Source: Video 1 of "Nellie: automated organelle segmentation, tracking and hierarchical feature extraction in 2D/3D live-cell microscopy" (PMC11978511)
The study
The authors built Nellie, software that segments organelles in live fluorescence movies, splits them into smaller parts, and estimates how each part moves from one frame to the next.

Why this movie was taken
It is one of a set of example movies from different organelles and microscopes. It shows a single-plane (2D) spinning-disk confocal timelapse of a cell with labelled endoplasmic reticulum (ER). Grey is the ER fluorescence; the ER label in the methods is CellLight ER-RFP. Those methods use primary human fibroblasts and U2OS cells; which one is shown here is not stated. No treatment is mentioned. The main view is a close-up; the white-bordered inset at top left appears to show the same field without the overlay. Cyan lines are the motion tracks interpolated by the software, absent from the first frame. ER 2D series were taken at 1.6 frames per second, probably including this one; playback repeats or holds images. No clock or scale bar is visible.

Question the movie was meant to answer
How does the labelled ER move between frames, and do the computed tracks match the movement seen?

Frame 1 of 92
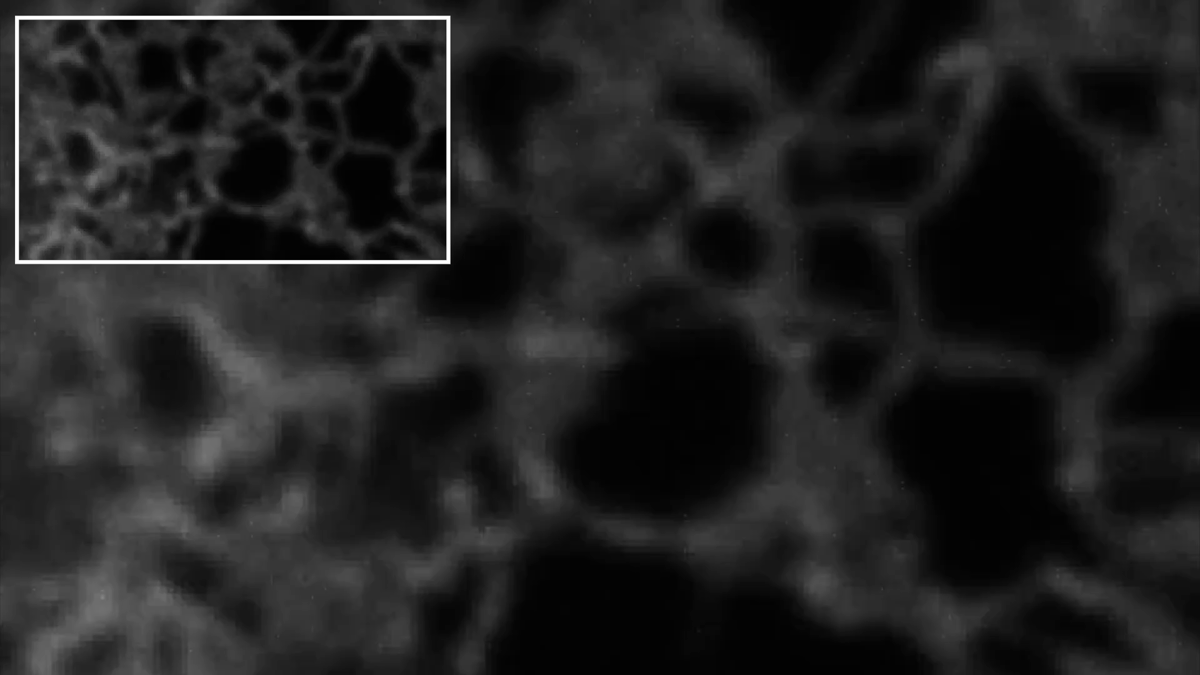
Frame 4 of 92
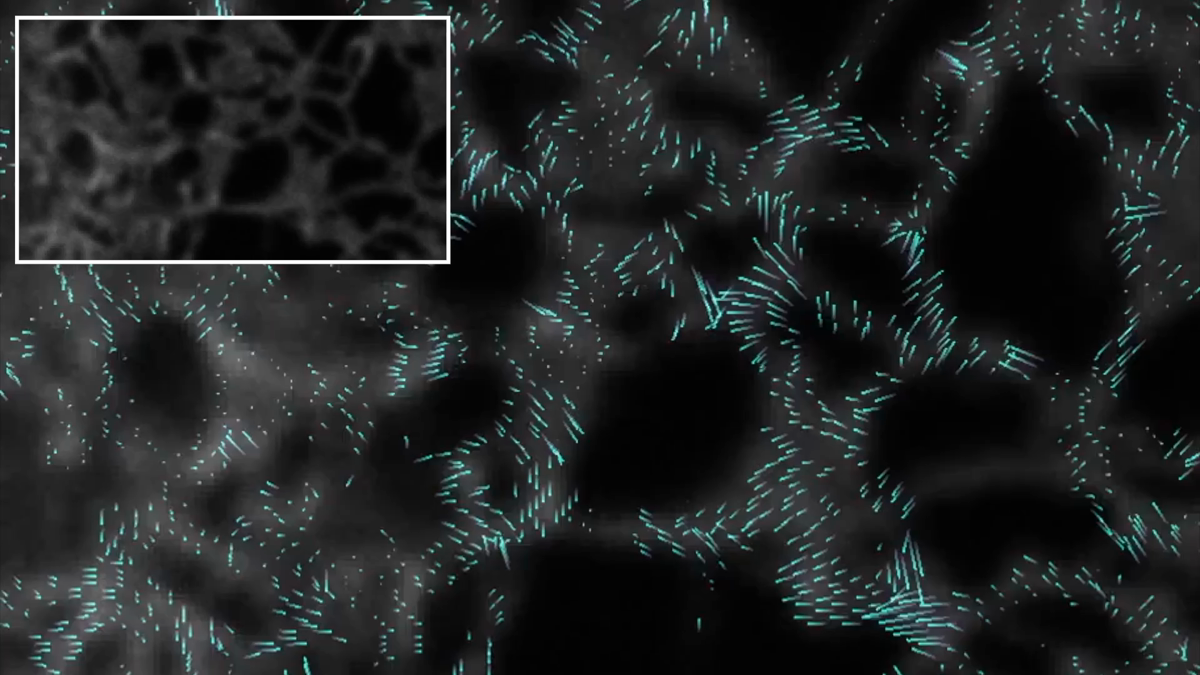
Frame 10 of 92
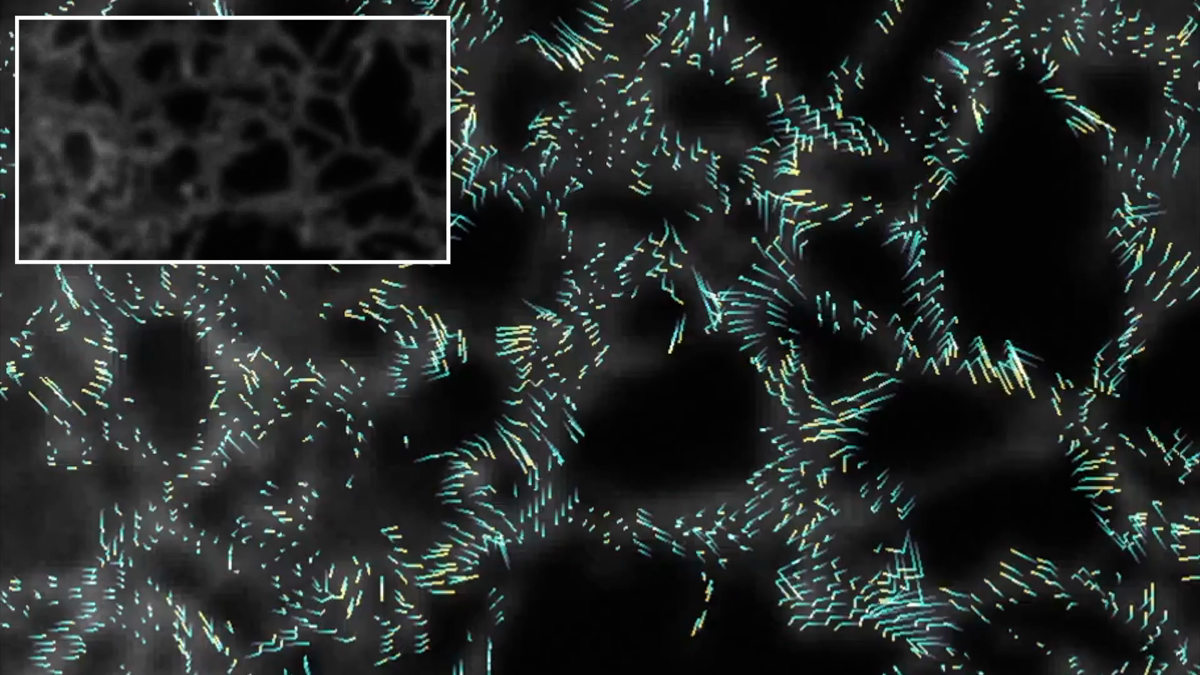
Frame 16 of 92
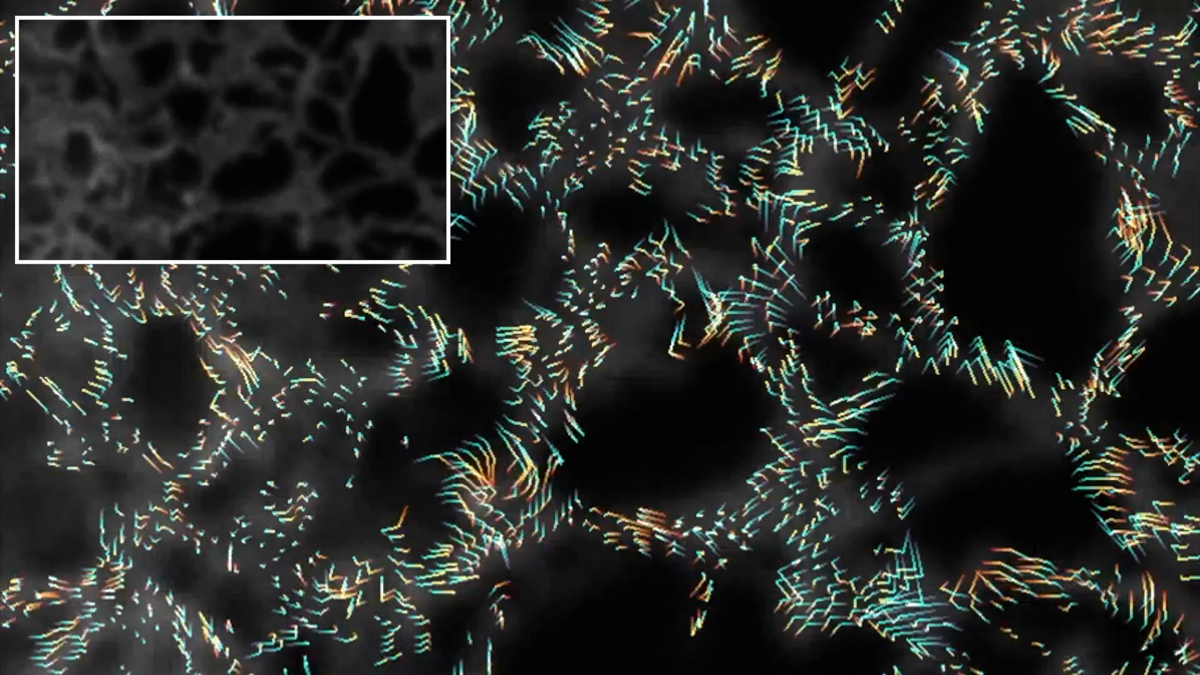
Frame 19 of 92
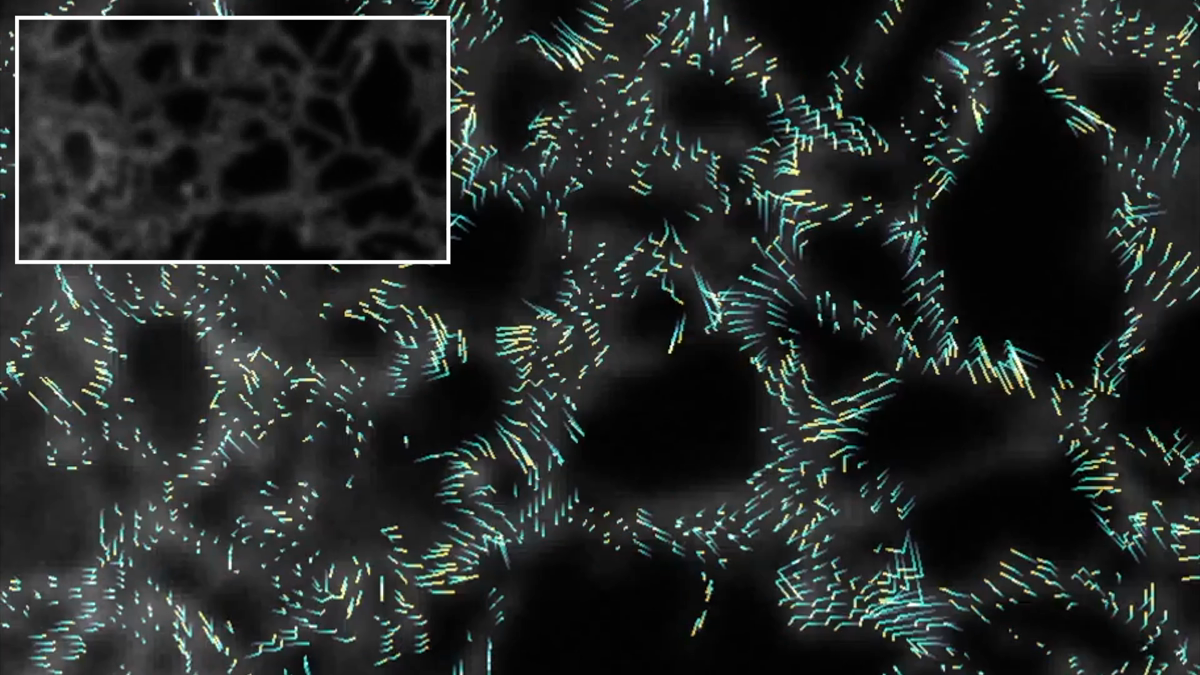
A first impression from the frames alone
A complete ER bridge divides a polygon in one displayed step, with no tip or precursor haze. Seen: the space is empty in the first acquisition (frames 1 and 31). In the next (frames 4, 25, 28, 34) a dim, gently arched strand crosses it end to end, and it persists in later acquisitions. This is the only clear topological change in the movie. Known: ER tubules can grow on motors or microtubule tips and fuse through atlastin. Inference: if the interval is about 0.6 s, growth, fusion and relaxation into a smooth arch all fit in one step, near the fast end of known behaviour. Alternatives are a ready-made tubule swinging or rising into the plane, or a strand peeling off the sheet margin. The last would need no tip growth.

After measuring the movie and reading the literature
New ER strand crosses a gap between images
Once, in one cell, a new strand of endoplasmic reticulum appears across an empty gap between two successive images and stays; it is real, how it got there cannot be seen, and its speed and frequency fit what is already known.

What cannot be tested comes first. There are no z planes, no microtubule label, no clock and no image inside the interval, so the mechanism and true speed are open. The claim rests on one event: one strand, in one of three image-to-image steps, in one cell.

That event is real. In the first ER image the lower-right gap is at the black floor along the later path (2-3 grey levels); in the next, a bowed strand at 26-29 levels crosses it. The inset agrees at five of five columns, and the gap changes from one dark region to two at five of five thresholds. The strand stays in all three images after its appearance. It is the largest newly filled patch of the step, 4429 px against 450 px. Drift is negligible.

The 92 frames hold only four ER images, replayed. Two mitochondrial movies share the schedule but cannot test an ER event.

'No tip or precursor' should be softened: a bright spot lies on the right wall where the strand later joins, and dims as it appears. A piece of the lower right wall vanishes in the same step, and the junction later slides upwards. Extension with fusion, and sideways sliding or peeling, both remain; so does tilting into focus, since one of two sharpness measures falls. No tracks lie on the strand.

Speed counts partly against ordinary tip growth. With a 65-130 nm pixel, assumed, one tip needs 1.8-3.7 um/s over 0.625 s, above the order-of-1-um/s growth in PMC11494354, but below the 5 um/s that PMC8472773 gives for highly motile ER tubules. A uniformly longer interval would relax this; the strand's step is not a longer gap than the others, since all three decorrelate alike (0.903, 0.912, 0.914), although its measured flow is the largest.

The nearest paper opened, PMC11494354, describes a new COS7 tubule at 0.6 s steps. Its spawning rate, applied roughly to this field, predicts 0.35-0.8 new tubules per interval, so one in three steps is unremarkable.

Extended Data Fig. 3c shows this cell with the gap already divided, uncommented; passages and keyword searches of the text and supplements found nothing on it.

Verdict: one genuine, undersampled example of known ER remodelling, mechanism undetermined, nothing new left beyond the example.

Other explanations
1. Strand rising or tilting into focus (about 15%). For: single plane, one of two sharpness measures falls. Against: no whole-field shift, gap at floor beforehand. Needs z data, not available. Local intensity sum has no power: box -3.6%, random boxes -2.8 +/- 3.7%.
2. Skipped acquisitions, real interval longer than 0.625 s (about 10%; can combine with any mechanism). For: no clock; 1.6 frames/s not tied to this file; the strand step has the largest flow, 0.79 against 0.60 and 0.39 camera pixels. Against: on the whole inset the three steps decorrelate almost equally, 0.903, 0.912, 0.914, so this step is not a longer gap than the others; a uniform skip remains untestable.
3. Rendering, compression or drift artefact (<1%): main view and inset agree at 5 of 5 columns.
4. Unknown fast bridging mechanism (<2%): nothing requires it.

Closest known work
Nearest: PMC11494354 (opened by passages; figure not viewed): confocal COS7 ER at 0.6 s steps with a new tubule and loop closures; spawning 8.5e-3 per um per s; growth of order 1 um/s, modelled as nearly instantaneous, fusing on contact. Same: new tubule dividing a polygon at nearly this interval. Differs: cell, label, and no tip is caught here. Left as new: one further example, no new mechanism.
PMC8472773 (review, passages): highly motile ER tubules up to 5 um/s, missed at 1.5-5 s per frame; also sliding, fusion, ring closure. Differs: no such single event in passages read.
PMC8355327, PMC5705721 (passages): sideways motion of established tubules; not gap crossing.
PMC2922647 and PMC6528812: tried, not in the open collection.

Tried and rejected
Intensity balance for in-plane origin: looked conserved, but random boxes vary by 3.7%. Whole-inset dark-region counts went against a split (21 to 20, 15 to 13, 12 to 12, 8 to 7): other holes merging masks it, and the crop missed the inset's top; replaced by the direct two-point test. Inset new-ER area did not pick out the strand; not used. A check cropped beyond the inset into the overlay, giving false differences between repeats; redone in a check. A check correlations (0.907, 0.924, 0.954) used a partial inset and suggested a larger first step; the whole inset does not. Sharpness measures disagree. Scale bar unreadable.

